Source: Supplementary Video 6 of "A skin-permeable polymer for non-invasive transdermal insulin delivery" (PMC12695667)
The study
The authors attach insulin to OP, a water-soluble polymer whose charge depends on pH, apply the conjugate (OP-I) to skin of mice, rats and minipigs and to cultured skin models, and ask whether and how it travels through the skin layers. Cultured human keratinocytes (HaCat line) stand in for cells of the living epidermis.

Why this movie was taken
It is part of the work on how OP-I behaves at single cells. HaCat cells were given OP-I carrying the dye Cy3 (1 µg/ml Cy3-equivalent; 12 h in the caption, 4 h in the methods), stained for 5 min with the fluorescent lipid NBD-C6-HPC as membrane label, washed and imaged live by time-lapse TIRF microscopy, which favours signal close to the coverslip. Green is NBD-C6-HPC; red is OP-I-Cy3. Single merged panel, 300 frames; frame interval not stated, no clock. Scale bar 10 µm.

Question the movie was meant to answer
Where is the labelled conjugate relative to the membrane label, and does its position change over time, and if so how?

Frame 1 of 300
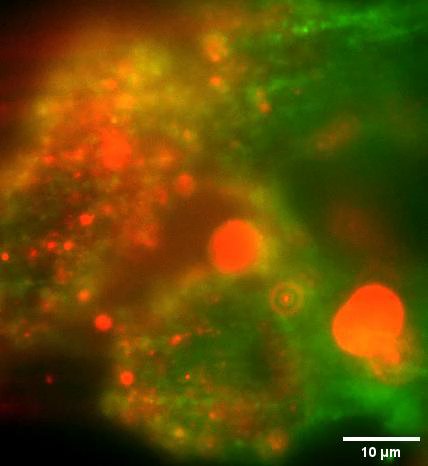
These HaCat keratinocytes stand in for the living epidermis, where a conjugate must either cross cells or pass along and between them. NBD-C6-HPC, a fluorescent phospholipid analogue, inserts into the plasma membrane but can also reach internal membranes in live cells, so it is not a strict marker of the cell edge. OP-I-Cy3 has been present for hours, so the movie starts well after first contact. It can test whether the conjugate stays with membrane and moves along it, or travels in vesicles as endocytosed cargo usually does.

At the start, the conjugate is spread unevenly among the cells. The cells on one side carry many Cy3 puncta, about 0.5–2 µm across, over a diffuse Cy3 haze, while their neighbour is mostly NBD-labelled with few puncta. Cy3 and NBD overlap in hazy patches near the margin of the loaded cells, consistent with conjugate at or near membrane, but many puncta hold no more NBD than their surroundings. Those could be endosomes, lysosomes or surface clusters. Two rounded Cy3 bodies, about 7 and 9 µm or more across, are too large for ordinary endosomes and so bright that their signal is clipped, which hides any internal structure. The central one holds more NBD than the dim region beside it, so membrane may enclose it; the brightest has no clear NBD outline and is perhaps an aggregate or debris. The haze and one ringed, defocused punctum show that signal reaches beyond a thin basal layer, so overlap alone cannot prove membrane binding. One frame says nothing yet about movement.

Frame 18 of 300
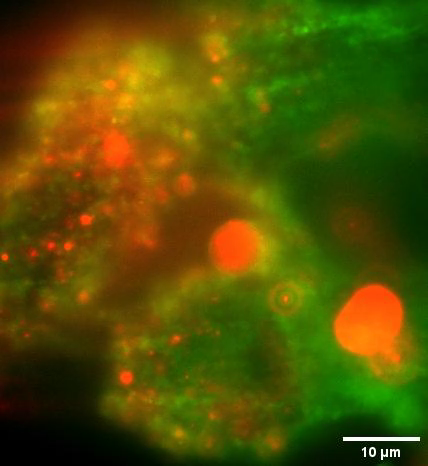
Most of the conjugate is held in place over this interval, while a small fraction moves freely. In the loaded cells the larger puncta keep their positions to within a few hundredths of a micrometre per frame, as expected for conjugate held in settled late endosomes or lysosomes, or in clusters anchored at the surface. The large Cy3 bodies also stay put, and the Cy3–NBD overlap near the cell margin persists, so there is no visible net transfer to the NBD-rich neighbour.

The exception is a particle at the border of the loaded cells and the dark gap. It jumps about 0.8 µm per frame in changing directions within an area some 2 µm across, and it swells to 2 µm, sharpens, nearly vanishes at frame 7 and returns until frame 12. That jitter, with changes in focus, fits Brownian motion in fluid, either free or on a loose tether. A second, fainter particle wanders in the gap at frames 1–3 and is lost. Reappearance argues against bleaching or breakdown, and neither loss demonstrates exocytosis or travel along membrane.

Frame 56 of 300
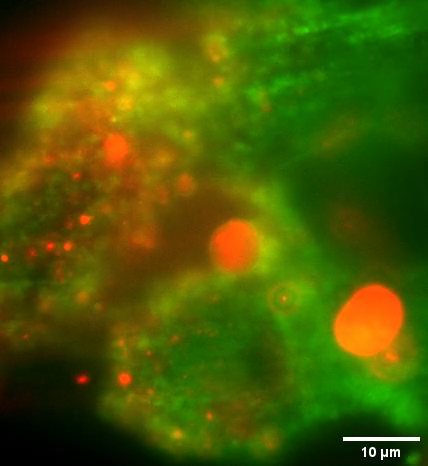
Most of the conjugate is still held by the loaded cells, while at least two Cy3 particles move freely in and beside the gap. One wanders in the open gap at frames 23–29, again at 39–44, and is back near its earlier site by this frame. The other shows faintly at the edge of the dim region at frames 19–28, then returns at frame 45 about 8 µm from the gap particle, at the margin of the upper loaded cell, as a disc some 2 µm across. Both are visible together around frames 24–27 and 53–56, so no single particle has jumped between the sites. Each steps nearly 1 µm per frame in shifting directions and goes in and out of focus, as diffusion through fluid predicts. Neither shows release from a cell or transport along membrane.

Inside the cells, the brighter puncta shift only slightly and the large bodies stay put, while several smaller puncta dim, probably through bleaching or small axial movements. Cy3 haze fades while NBD brightens in the loaded cells and the neighbour alike, so the brightening does not report local lipid insertion. The margin still has overlapping Cy3 and NBD, but its haze cannot reveal molecules exchanging within it. No net transfer to the NBD-rich neighbour is evident.

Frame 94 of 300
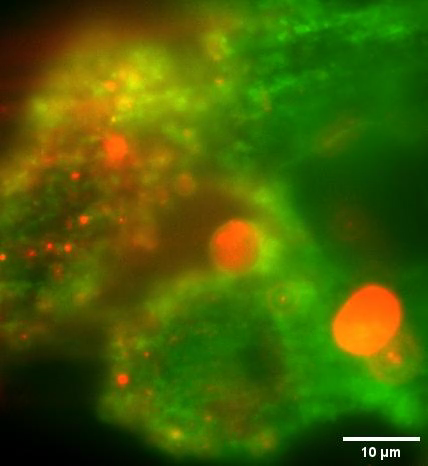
The two mobile Cy3 particles keep wandering, and one of them enters the dim region between the loaded cells. The gap particle stays visible beside the lower loaded cell until about frame 62, shifting 1–2 µm, then disappears.

The other goes about 5–6 µm from the edge of the upper loaded cell into the dim region by frame 72, then turns back some 3 µm, dims, and moves to and fro there from frame 80 until it is lost after frame 88. It swells, blurs and sharpens repeatedly, so it also moves axially. Its steps of about 1 µm per frame change direction at random, and the area it explores grows as diffusion predicts. The path therefore fits Brownian motion in a fluid-filled cleft continuous with the gap better than travel along the cell surface or vesicle transport along the cytoskeleton. The spot shows no clear NBD rim.

Most conjugate remains held. A small punctum appears inside the upper cell and stays put, probably by coming into focus; the large bodies barely move.

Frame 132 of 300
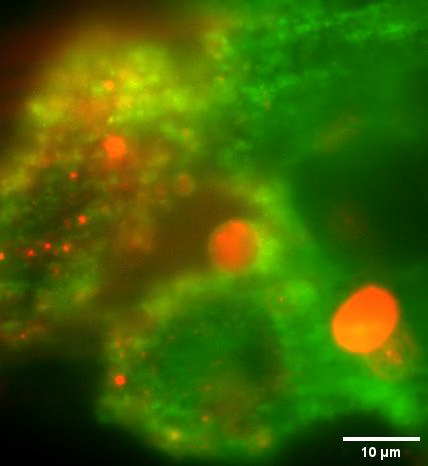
Most of the conjugate stays held in the cells, while a Cy3 particle keeps wandering in the dim region between the two loaded cells. It returns at frame 96 within 1–2 µm of where a particle faded at frame 88, so it is probably the same one. It is visible in bursts at frames 96–104, 108–113 and 117–122, roaming over about 5 µm toward and away from the gap, and is then lost. The reversals and blinking fit diffusion in a fluid-filled cleft with axial excursions; separate particles remain possible. The particle has no clear NBD rim, and none is visible in the open gap through this interval.

Inside the cells, settled puncta shift by about 0.3–0.4 µm toward the gap, and the lower cell's edge advances with them. The neighbour's NBD texture and the central large body move by less than 0.1 µm. This is therefore slow creep of the loaded cells rather than drift of the whole field or trafficking of single vesicles. The small punctum that appeared earlier in the upper cell fades, through defocus or bleaching. No net transfer to the NBD-rich neighbour is evident.

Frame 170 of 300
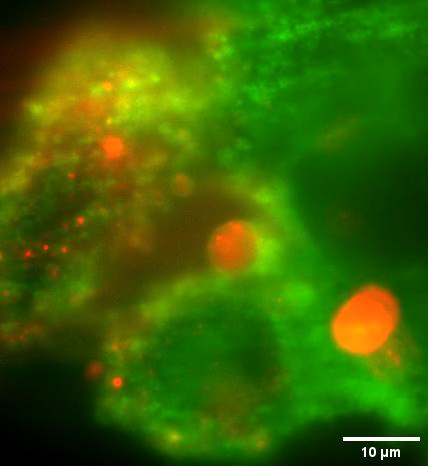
Most conjugate still stays where the cells hold it, but a mobile Cy3 particle is back in the open gap beside the lower loaded cell, after more than 80 frames with none visible there. It shows faintly at frame 151 and brightly by 153, then wanders and fades in and out, ending about 3.5–4 µm nearer that cell. By this frame it is a blurred disc some 2 µm wide just outside the cell's edge. A particle that fades and returns while stepping about 0.8 µm per frame in changing directions fits diffusion through fluid with axial excursions. It sits about 3.5 µm from the settled punctum inside the cell, which has not visibly shed it, so neither release nor uptake is shown.

Settled puncta again shift by about 0.3 µm toward the gap while the neighbour's NBD texture does not, so the loaded cells are creeping rather than the whole field drifting. Some smaller puncta fade, through bleaching or defocus. The central large body looks patchier, with two brighter spots inside, now that its signal has fallen below clipping; its contents are uneven, and whether they changed cannot be told. It keeps NBD above the dim region beside it. The Cy3–NBD overlap at the margin persists, with no evident transfer to the neighbour.

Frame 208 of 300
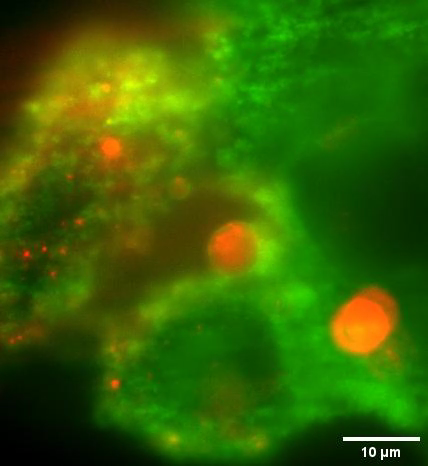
Most conjugate stays held in the cells while Cy3 particles outside the settled pool keep wandering. The particle beside the lower loaded cell remains within 1–3 µm of its edge until about frame 177, then moves off into the gap and is lost after frame 182, about 8 µm from where it was at frame 170. It leaves without attaching, so the earlier approach did not end in visible uptake. From frame 184 another spot appears in the dim region between the cells and wanders over 4–5 µm beside the central large body. It is sharpest at frames 196–197, when a ring surrounds it, and is faint or lost by frame 206. Both paths reverse and change focus, which fits confined or free diffusion better than directed transport.

The brightest large body shows a disc overlapping a dimmer cap, probably an existing boundary unmasked as Cy3 fades below clipping. Settled puncta shift by about 0.3 µm toward the gap while the central body moves about 0.1 µm and the neighbour hardly at all, so the loaded cells creep independently of their surroundings. No transfer to the neighbour is evident.

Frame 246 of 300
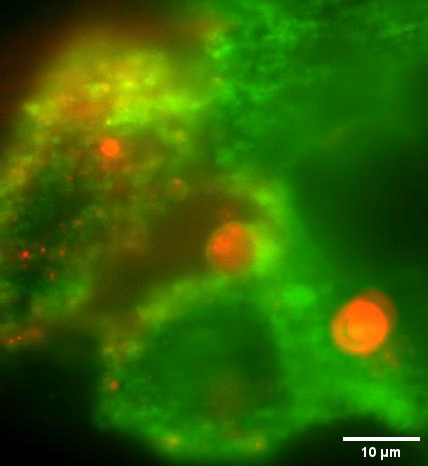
Most conjugate is still held in the cells, while one Cy3 particle wanders through the dim region between them. It appears beside the central large body at frame 212, close to where the previous faint spot vanished, and moves about 4–5 µm toward the upper loaded cell by frame 227, out of sight for part of the way. It then turns back with several fades and is only a faint patch near its starting point now. This out-and-back path, with no preferred direction from step to step, fits diffusion in a confined fluid space better than steady transport. The particle's 4 µm ring is probably a diffraction halo rather than a membrane, meaning it lies above or below focus. It starts beside the large body, but that body shows no matching loss, so shedding is not shown.

The bright body's disc and cap move no further apart, as expected of an existing boundary. Several settled puncta dim, probably through bleaching or defocus. Contents of the loaded cells, now with the central body, shift 0.1–0.2 µm while the neighbour stays still, so the creep continues more slowly. No transfer to the neighbour is evident.

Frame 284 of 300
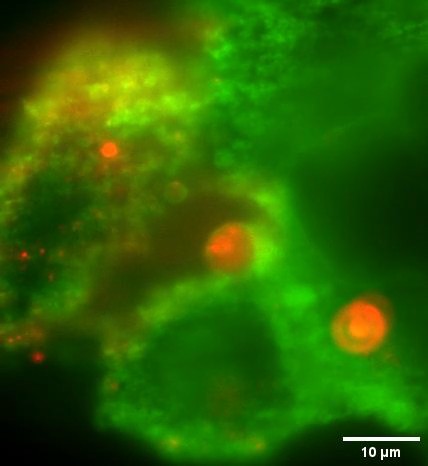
The keratinocytes still hold most of the conjugate, while Cy3 particles outside the settled pool keep coming and going. The faint patch beside the central large body brightens against its edge, stays until frame 252 and is then lost. The body looks much as before, so the particle more likely slipped past or left focus than fused, though a small gain would be hard to see.

About 24 frames later, a compact Cy3 particle of 1–2 µm enters the open gap from outside the field and travels about 4 µm in eight frames, just below the upper loaded cell. It is over 30 µm from the lost patch, so it is probably a different particle. Its position in the gap fits diffusion or flow in fluid better than vesicle transport, but so short a path cannot separate them.

The brightest body dims around a core about 2–3 µm wide, the last part still clipped, so it is probably layered, with fading Cy3 unmasking what was already there. Several settled puncta dim too, including the large one near the lower cell's edge. The loaded cells' creep toward the gap has nearly stopped. No transfer to the neighbour is evident.

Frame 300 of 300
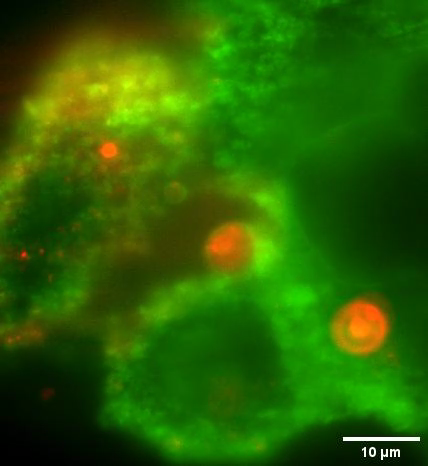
The Cy3 particle that entered the open gap wanders there without attaching to either loaded cell, which makes free diffusion in fluid more likely than the steady flow I also allowed. It drifts about 3 µm toward the lower loaded cell by frame 295, stays some 5 µm short of its edge, then turns and moves about 4 µm deeper into the gap. It dims, brightens, sharpens and nearly vanishes at frame 297 before returning faintly, so it also moves axially. Its short steps make a single particle the likeliest reading.

The lower loaded cell now draws its gap-facing edge back by about 0.5–0.8 µm after frame 284, reversing its earlier slow advance. The fading punctum near that edge moves back with it, so cargo there rides with the cell. The cause is unknown; ordinary edge retraction or stress are guesses. The large bodies stay put, and some puncta dim further. The brightest body now shows a core within a separate rim, supporting a layered structure, though focus could sharpen the contrast.

Over the whole movie, Cy3–NBD overlap persists at the margin without evident transfer to the neighbour. The clear movers are particles in the gap and the dim region, while exchange of single molecules along membrane would be hidden in the haze.

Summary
These HaCat keratinocytes had been exposed to OP-I-Cy3 for hours, so the movie follows conjugate already distributed. From frame 1, Cy3 overlaps NBD-labelled lipid in the loaded cells' margins, fills puncta with little extra NBD and large bodies, and forms loose particles. Settled puncta and bodies move only slowly: contents of the loaded cells creep up to 1–2 µm toward the gap by about frame 246 while the neighbour's NBD texture stays within about 0.2 µm. The lower cell's edge advances with them, then retracts by 0.5–0.8 µm after frame 284.

The clear movers lie in the gap beside the cells and the dim region between them, notably around frames 1–12, 45–88, 96–122, 151–182, 184–206, 212–252 and 276–300. At least two are present at once. They step about 1 µm per frame, about half of successive steps reverse, and mean squared displacement rises in proportion to elapsed frames (about 1, 2, 4.5 and 8 µm² after 1, 2, 4 and 8 frames). That is Brownian motion in fluid, with axial excursions, rather than directed transport.

Cy3 fades while NBD brightens by about a fifth to two fifths in most cell areas, so the margin shifts from mixed signal toward NBD. Bleaching and defocus are likely; loss of conjugate from membrane is possible. No transfer to the NBD-rich neighbour is evident.

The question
The movie answers partly. Frames 1, 56, 170 and 300 show a persistent Cy3–NBD overlap in hazy margins. In the loaded cells the two signals also vary together at fine scale throughout, and this is mostly lost when one is displaced by 2 µm. This is consistent with conjugate on or near membrane, alongside many Cy3 puncta without extra NBD. NBD can enter internal membranes and signal reaches beyond a thin basal layer, so overlap does not establish membrane binding. In the study's confocal movie of OP-I-Cy5 (Supplementary Video 7), nearly all conjugate lies on or beside NBD-labelled structures, mostly cell borders, which supports surface association.

Position does change for a minority of particles, but they diffuse randomly in fluid, off the membrane label. Membrane-bound travel, endocytosis, release and cell-to-cell transfer are not demonstrated. Molecules moving within the haze would be invisible, so such movement is not excluded either.

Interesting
Cy3 loss is uneven. The lower cell's gap-side rim falls to about a sixth of its starting signal, while the upper margin keeps about three quarters and the dim region nearly half. Faster bleaching near the coverslip, defocus or real loss of conjugate could explain this. Z-stacks and a fixed, labelled control would separate them.

NBD brightens somewhat more where Cy3 started high (about 1.4-fold) than where it was low (about 1.1-fold). A changing illumination or focus could do this. So could relief of energy transfer as Cy3 bleaches: NBD lipid does pass energy to a rhodamine lipid in membranes (PMC3509596), which would put some conjugate within nanometres of lipid. The relation is weak and confidence is low; acceptor bleaching with an unlabelled-conjugate control would test it.

The central body holds NBD above the dim region beside it throughout, so membrane may enclose it, whereas the brightest body has no clear NBD outline. Its lobed, uniform look at frame 1 is clipped signal, and the core within a rim at frame 300 may have been there all along. A LAMP1 marker and unclipped z-stacks would help.

A Cy3 punctum at the upper cell's gap-facing edge is there from frame 1; a second is clear by about frame 190 as the haze fades. NBD in the neighbour goes gradually from streaks to grains, with streaks still present at frame 170. Focus change or membrane reorganization could cause either.

